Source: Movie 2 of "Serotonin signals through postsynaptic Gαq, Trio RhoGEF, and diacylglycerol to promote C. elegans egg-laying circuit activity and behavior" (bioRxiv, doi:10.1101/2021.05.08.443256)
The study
The authors use mutants, optogenetics, drugs and calcium imaging in adult C. elegans hermaphrodites to ask how the G protein Gαq and its effectors act in the neurons and vulval muscles used for egg laying.

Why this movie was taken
It is part of a test of PMA, a phorbol ester that mimics the lipid messenger diacylglycerol. The animals are egl-30(ad805), a strong loss-of-function Gαq mutant, without or with 10 µM PMA in the agar (exposure about 1.5 to 2 h before recording). Vulval muscles express GCaMP5 (calcium sensor) and mCherry (reference); colour shows the GCaMP5:mCherry ratio, blue low calcium, red high. Unrestrained worms under an agar chunk, 20x objective, imaged every 50 ms; full recordings lasted 10 min. A title card introduces the untreated animal (anterior at bottom, ventral on right); the PMA part presumably follows, and its orientation may differ. Playback speed and scale are not known.

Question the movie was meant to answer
What is vulval muscle calcium activity like in this mutant without and with PMA, and does PMA make any difference?

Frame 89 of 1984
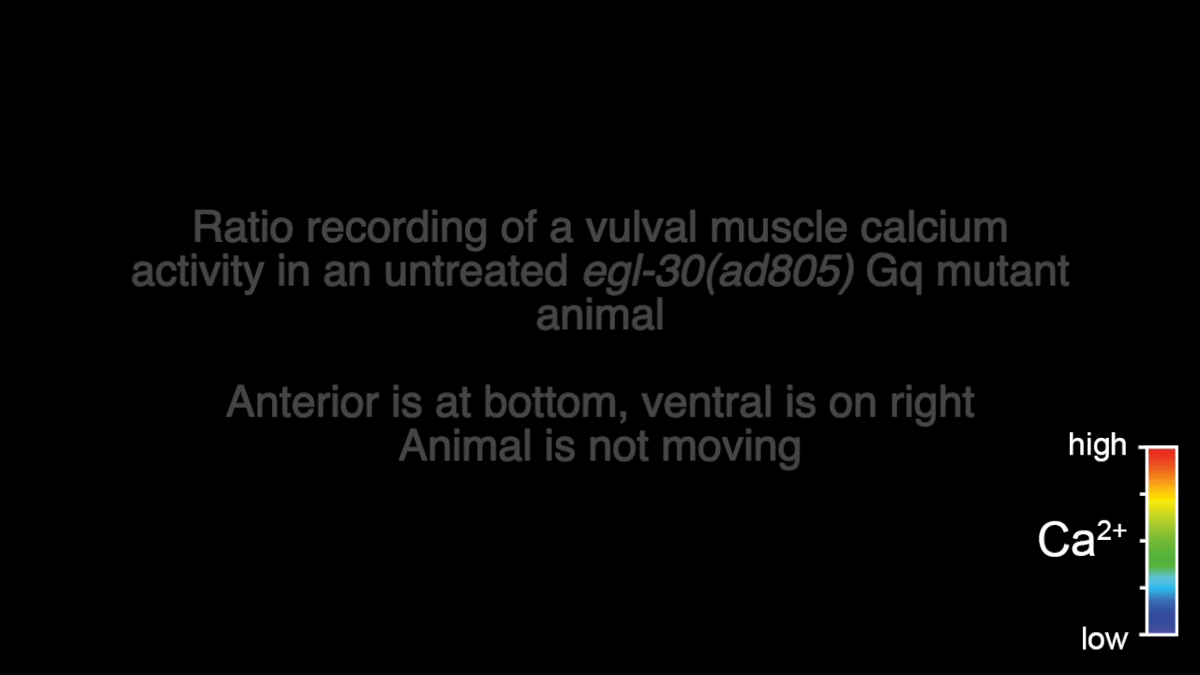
The vulval muscles open the vulva so that eggs can leave the uterus. In wild-type worms, HSN motor neurons release serotonin and neuropeptides that make these muscles excitable, while acetylcholine from VC and ventral cord motor neurons helps time their activity with body bends. Calcium entering the vm1 muscles alone gives weak twitches; when vm2 joins and anterior and posterior muscles contract together, the vulva opens. Gαq (EGL-30) promotes this activity in both neurons and muscles. It activates PLCβ, which makes IP3 and diacylglycerol (DAG), and the Trio RhoGEF. DAG recruits UNC-13 to promote transmitter release and activates protein kinase C. Strong Gαq mutants move little and retain eggs.

PMA stands in for DAG, so the experiment asks whether supplying that one signal downstream of the missing Gαq can restore muscle calcium activity. Because PMA reaches every tissue, a rescue alone would not show whether neurons or muscles respond.

No muscle is visible yet: the card only introduces the untreated mutant and states that it is not moving, which fits weak Gαq signalling in locomotor circuits. Its calcium state is still unknown; I would expect mostly low GCaMP5:mCherry ratios with few transients.

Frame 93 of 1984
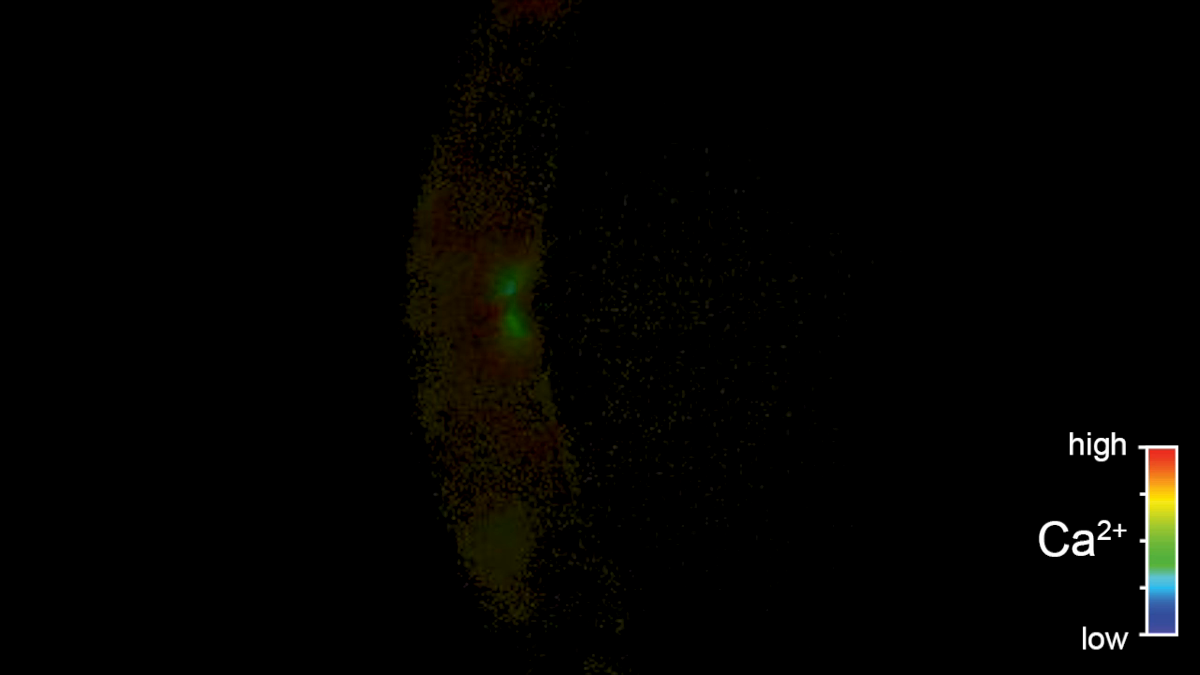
The untreated mutant's vulval muscles appear to be at rest, with the anterior and posterior groups flanking the vulva on the ventral side and both reading in the low-to-middle part of the GCaMP5:mCherry scale, about 0.35 to 0.41 of the way up it. The posterior group, as the card orients the animal, has a small core with a slightly lower ratio, but neither group shows the high ratio expected of a strong, shared contraction. This fits my expectation of quiet muscle without Gαq drive, though one moment cannot separate true rest from a gap between transients. The ratio also need not be near zero, because it sets a relative baseline and resting muscle holds some calcium.

The recording is dim, so faint muscle signal should not be taken as low calcium; the ratio is the measure that counts. The higher ratios across the rest of the body probably come from weak signal and gut autofluorescence, where little mCherry makes the ratio unreliable. Only the muscles flanking the vulva should be read as calcium.

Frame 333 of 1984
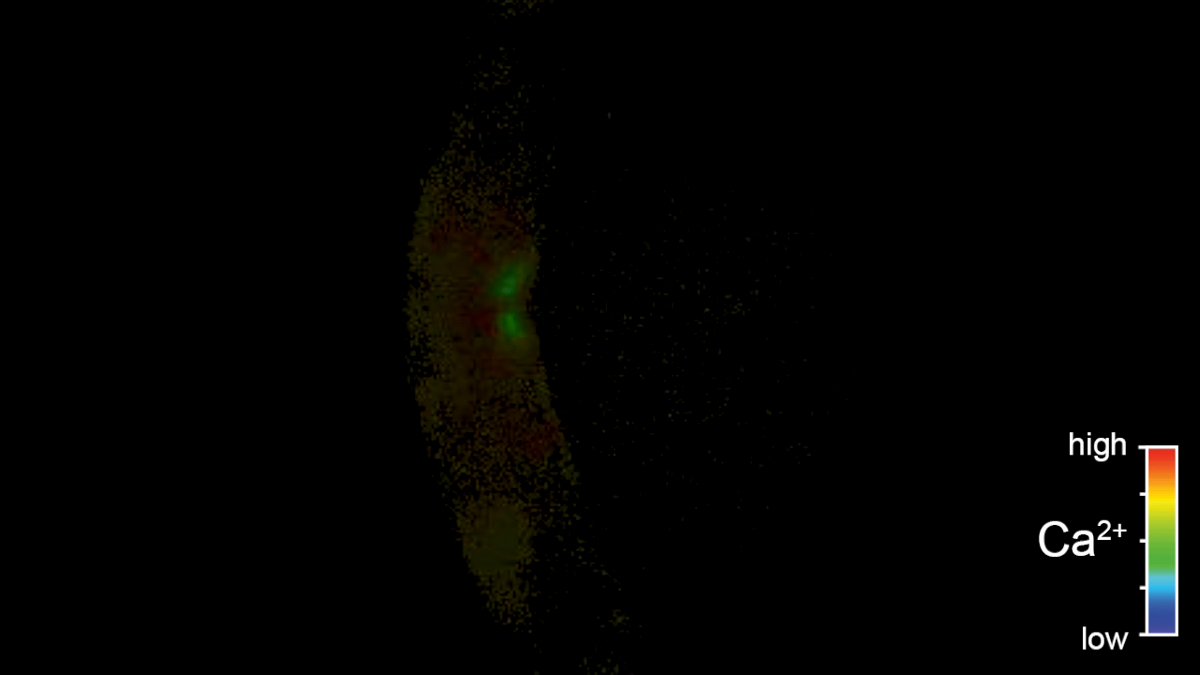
The untreated mutant's vulval muscles stay quiet over this interval. At every moment I can compare, the anterior and posterior groups hold the same low-to-middle GCaMP5:mCherry ratio to within a few percent of the scale, with neither a one-sided rise like a twitch nor a shared rise like an egg-laying contraction. The slightly lower core in the posterior group varies only within noise. This makes sustained rest much more likely than a single gap between transients.

The worm also keeps almost the same shallow bend, and no egg appears. In wild-type worms, motor circuits that drive body bends also help time vulval muscle activity, so weak Gαq signalling has probably removed rhythmic input as well as lowering transmitter release and muscle excitability. This movie cannot separate those causes.

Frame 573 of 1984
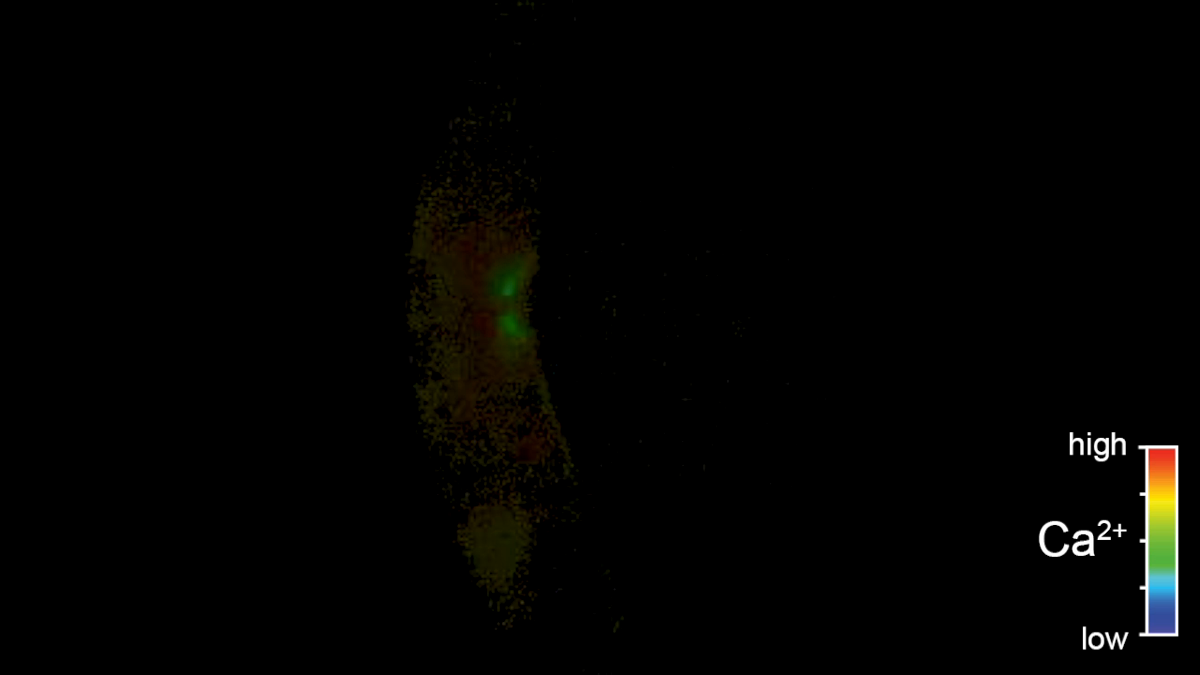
The untreated mutant's vulval muscles remain at rest. The anterior and posterior groups hold the same low-to-middle GCaMP5:mCherry ratio throughout, and the small changes at the posterior group's core come and go within noise. The two groups also keep their spacing, so there is no sign of the muscles shortening or the vulva opening, and the body hardly shifts.

This longer quiet stretch strengthens the case for a stable silent state. In wild-type worms, vulval muscles show brief twitch transients even between egg-laying bouts, and eggs accumulating in the uterus stretch it and help raise muscle activity. Strong Gαq mutants retain eggs, so that stretch signal is probably present here but unable to excite the muscles without Gαq signalling. The uterus cannot be seen clearly enough to confirm this, and brief twitches could still fall between the moments compared.

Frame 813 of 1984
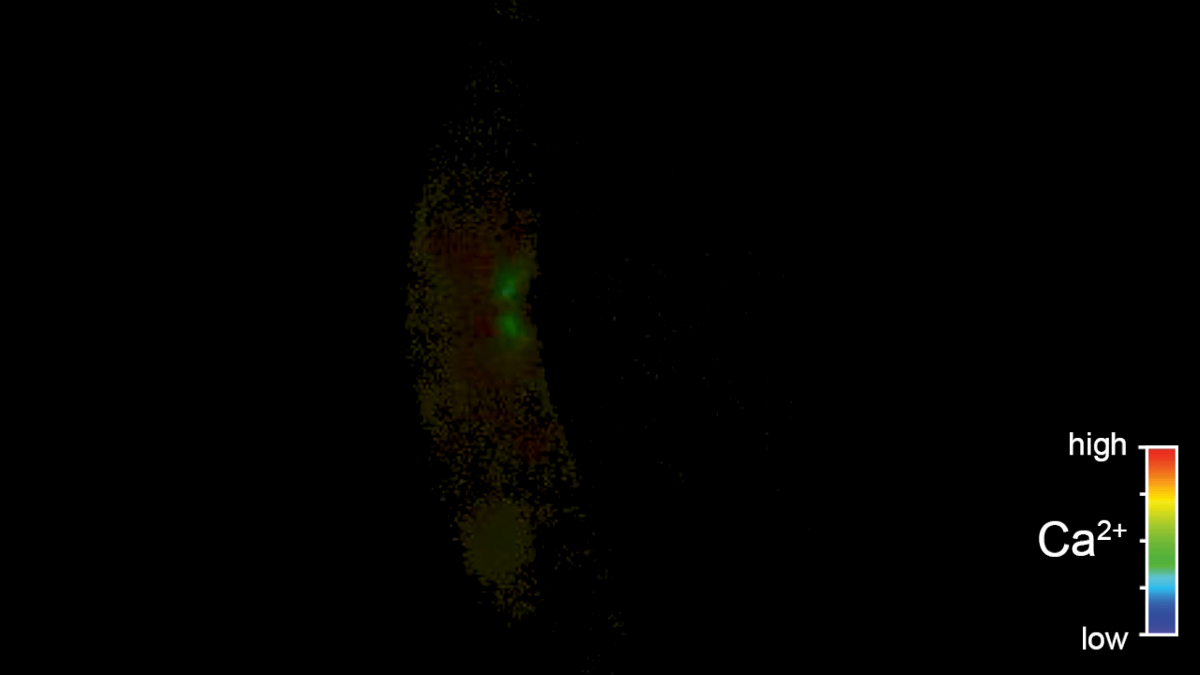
The untreated mutant's vulval muscles stay silent. The anterior and posterior groups keep the same low-to-middle GCaMP5:mCherry ratio, the slight variation in the posterior core is no larger than before, and the vulva stays closed with no egg beside it. The body holds its shallow bend, so locomotor muscle is also showing no clear activity.

Silence does not mean that the muscles have lost the ability to fire. Their calcium channels and contractile machinery may be intact, with too little excitatory transmitter or too little excitability to reach threshold. Losing Gαq weakens the DAG, IP3 and Trio RhoGEF branches together, so this baseline cannot show which one matters. The PMA animal is the useful test: transients there would mean that the muscles can still respond and that the DAG branch alone can restore activity. Continued silence would point to the other branches, or to insufficient drug action.

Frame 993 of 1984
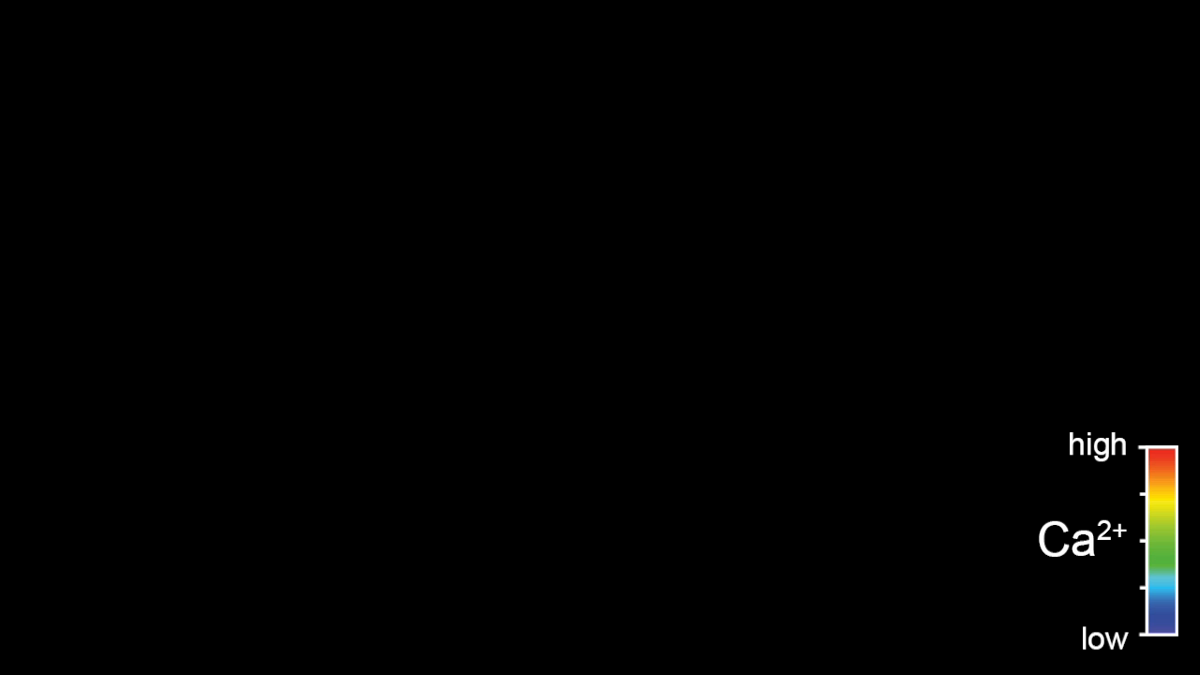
The untreated mutant's vulval muscles stay at rest until its recording ends. The anterior and posterior groups keep the same low-to-middle GCaMP5:mCherry ratio and spacing, with no twitch, shared contraction or egg release at the moments I can compare. The body also keeps its bend. The blank field that follows is a break in the movie, not a fall in calcium.

This gives a quiet baseline for the PMA test. PMA binds the same C1 domains as DAG, but DAG kinase cannot clear it, so its signal should persist through the long exposure. It supplies neither IP3 nor Trio RhoGEF activation. If transients appear in the PMA animal, their calcium would probably come largely through voltage-gated channels such as EGL-19, triggered by restored transmitter release or greater muscle excitability, although residual IP3 signalling could contribute.

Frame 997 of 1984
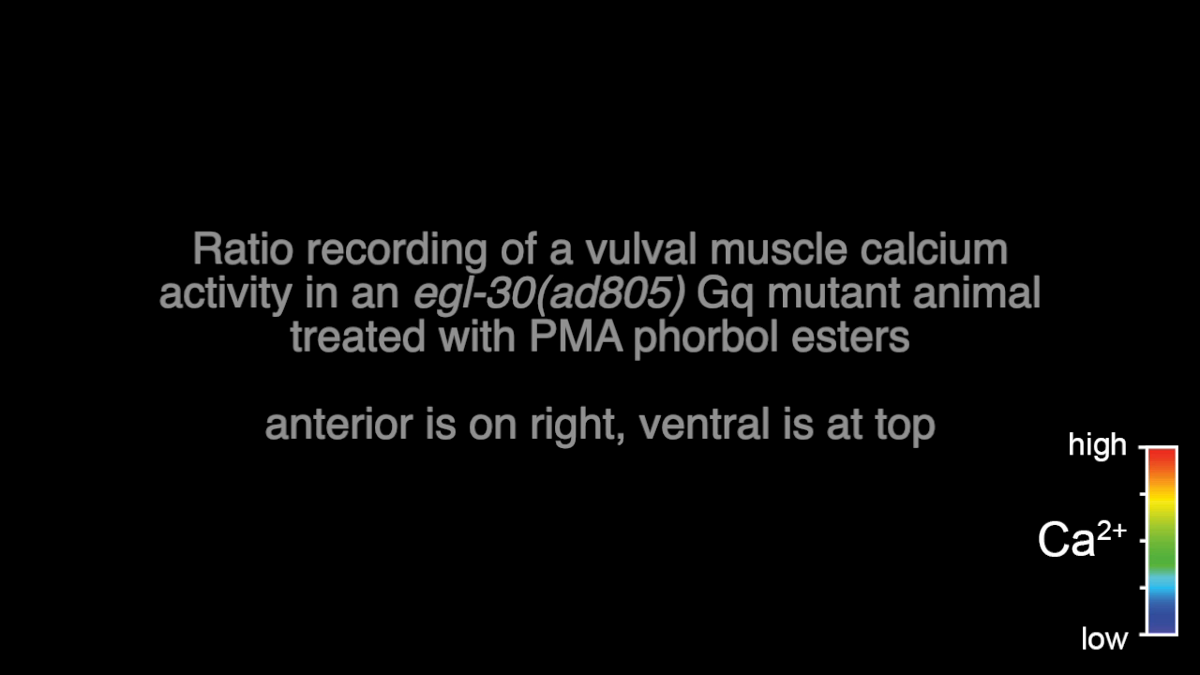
The next animal carries the same egl-30(ad805) mutation, so its Gαq signalling is still defective, but PMA should now be occupying DAG-binding proteins such as UNC-13 and protein kinase C throughout its tissues. No muscle is visible yet. The card only names the treatment and states an orientation. In a worm that bends deeply, a fixed orientation label can fail, so head and tail should be judged from the animal's own anatomy (pharynx, gut and tail taper) before muscle groups are called anterior or posterior or crawling is called forward or backward.

The pattern of any activity will matter. Isolated, one-sided transients would suggest that PMA restores only some excitation, whereas anterior and posterior muscles rising together with vulval opening would mean that the egg-laying program can run despite the Gαq defect. Returning body bends would suggest that motor neurons are releasing more transmitter too, although PMA could also act in muscle. This is probably a different worm, so the comparison is between individuals, and exposure began long before recording, so the onset of the drug's effect will not be seen.

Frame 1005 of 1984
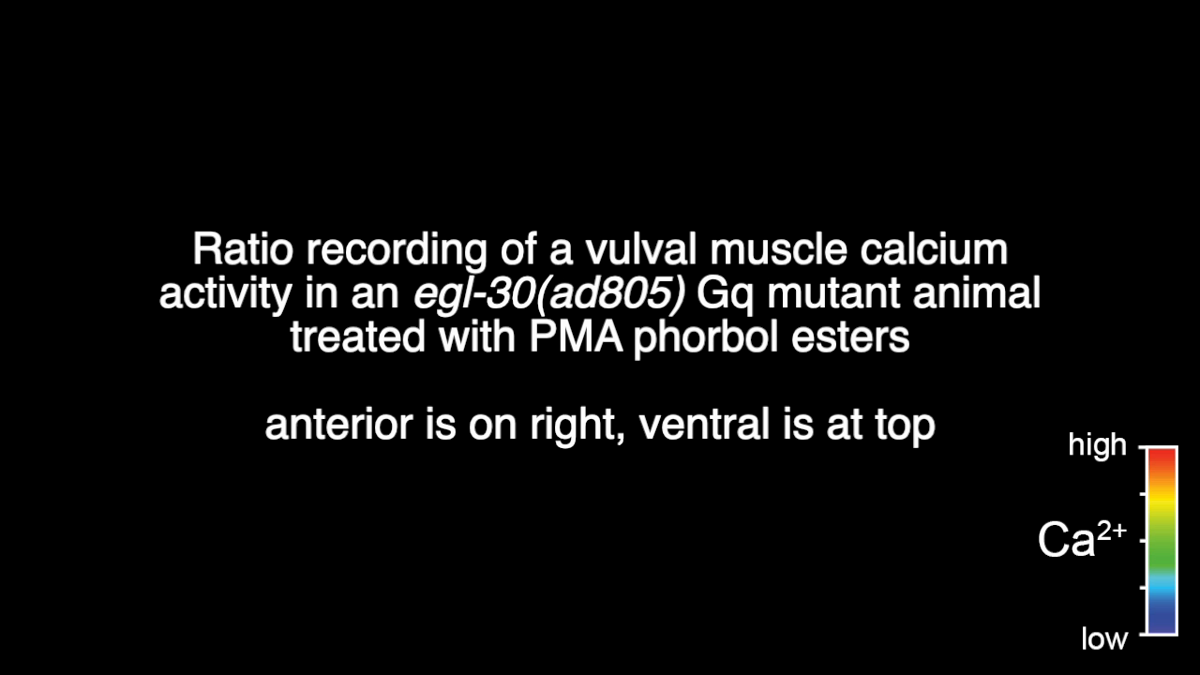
The PMA-treated mutant's vulval muscles are still out of view, so this interval says nothing about their calcium. Only the card has finished appearing. Unlike the card for the untreated worm, it does not say that the animal is not moving, but that omission is no evidence that locomotion has returned.

The calcium scale has the same layout as before, but it gives no numbers, so a change over time within this animal's muscles will be safer evidence than a small difference in resting ratio between the two worms. If PMA has made the muscles or their motor neurons more excitable, the ratio should rise and fall as transients. A steady, slightly higher ratio would be harder to interpret, because it could reflect a different baseline between individuals.

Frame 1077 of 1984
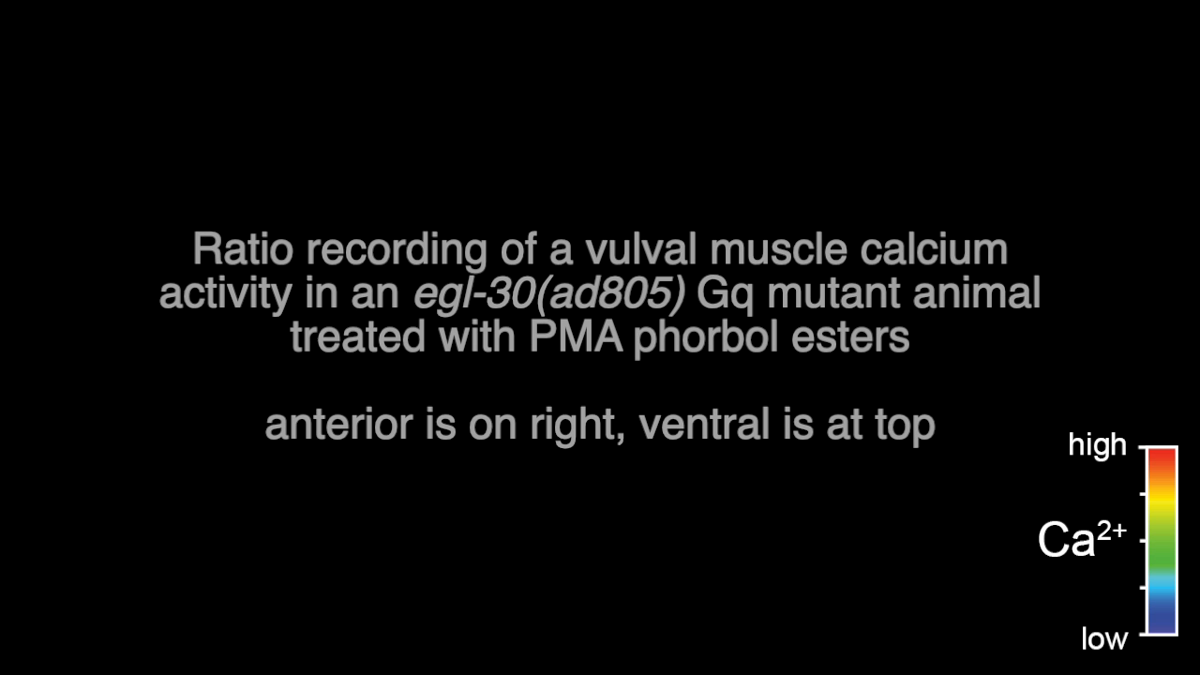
The PMA-treated mutant's vulval muscles have still not come into view, so nothing can be said yet about their calcium or about whether the worm moves. The card is fading out, and the recording should follow.

When the worm appears, its posture will be worth reading alongside the muscle ratio. If PMA acts mainly through UNC-13 and protein kinase C in motor neurons, body bends might return together with vulval muscle transients, because the same kind of cholinergic drive reaches both sets of muscle. Transients in a worm that stays still would suggest that the egg-laying circuit or its muscles respond more readily to the DAG signal than the locomotor circuit does, though this one animal could not settle which cells are responsible.

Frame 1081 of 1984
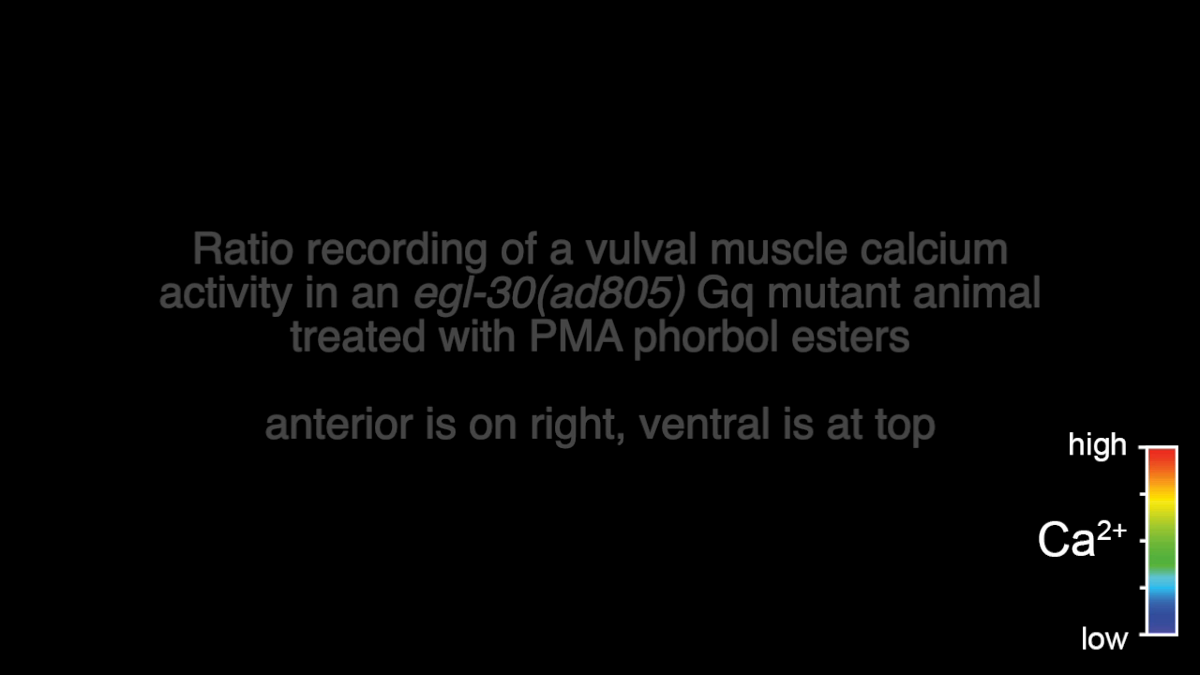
The PMA-treated mutant's vulval muscles are still hidden, because the card has only faded further, so this interval adds nothing about their calcium, the vulva or the worm's movement.

One limit is worth setting before the animal appears. In other work, phorbol esters strengthen transmitter release by acting on UNC-13 and protein kinase C, but they make release easier rather than deciding when it happens. If that holds here, PMA would raise the chance that existing neuronal activity reaches the muscles, and transients should still come as separate events with quiet gaps. A ratio that stayed high throughout would suggest something different, such as muscle held in tonic excitation by a drug signal that is never switched off. The timing of any activity will therefore be as informative as its size.

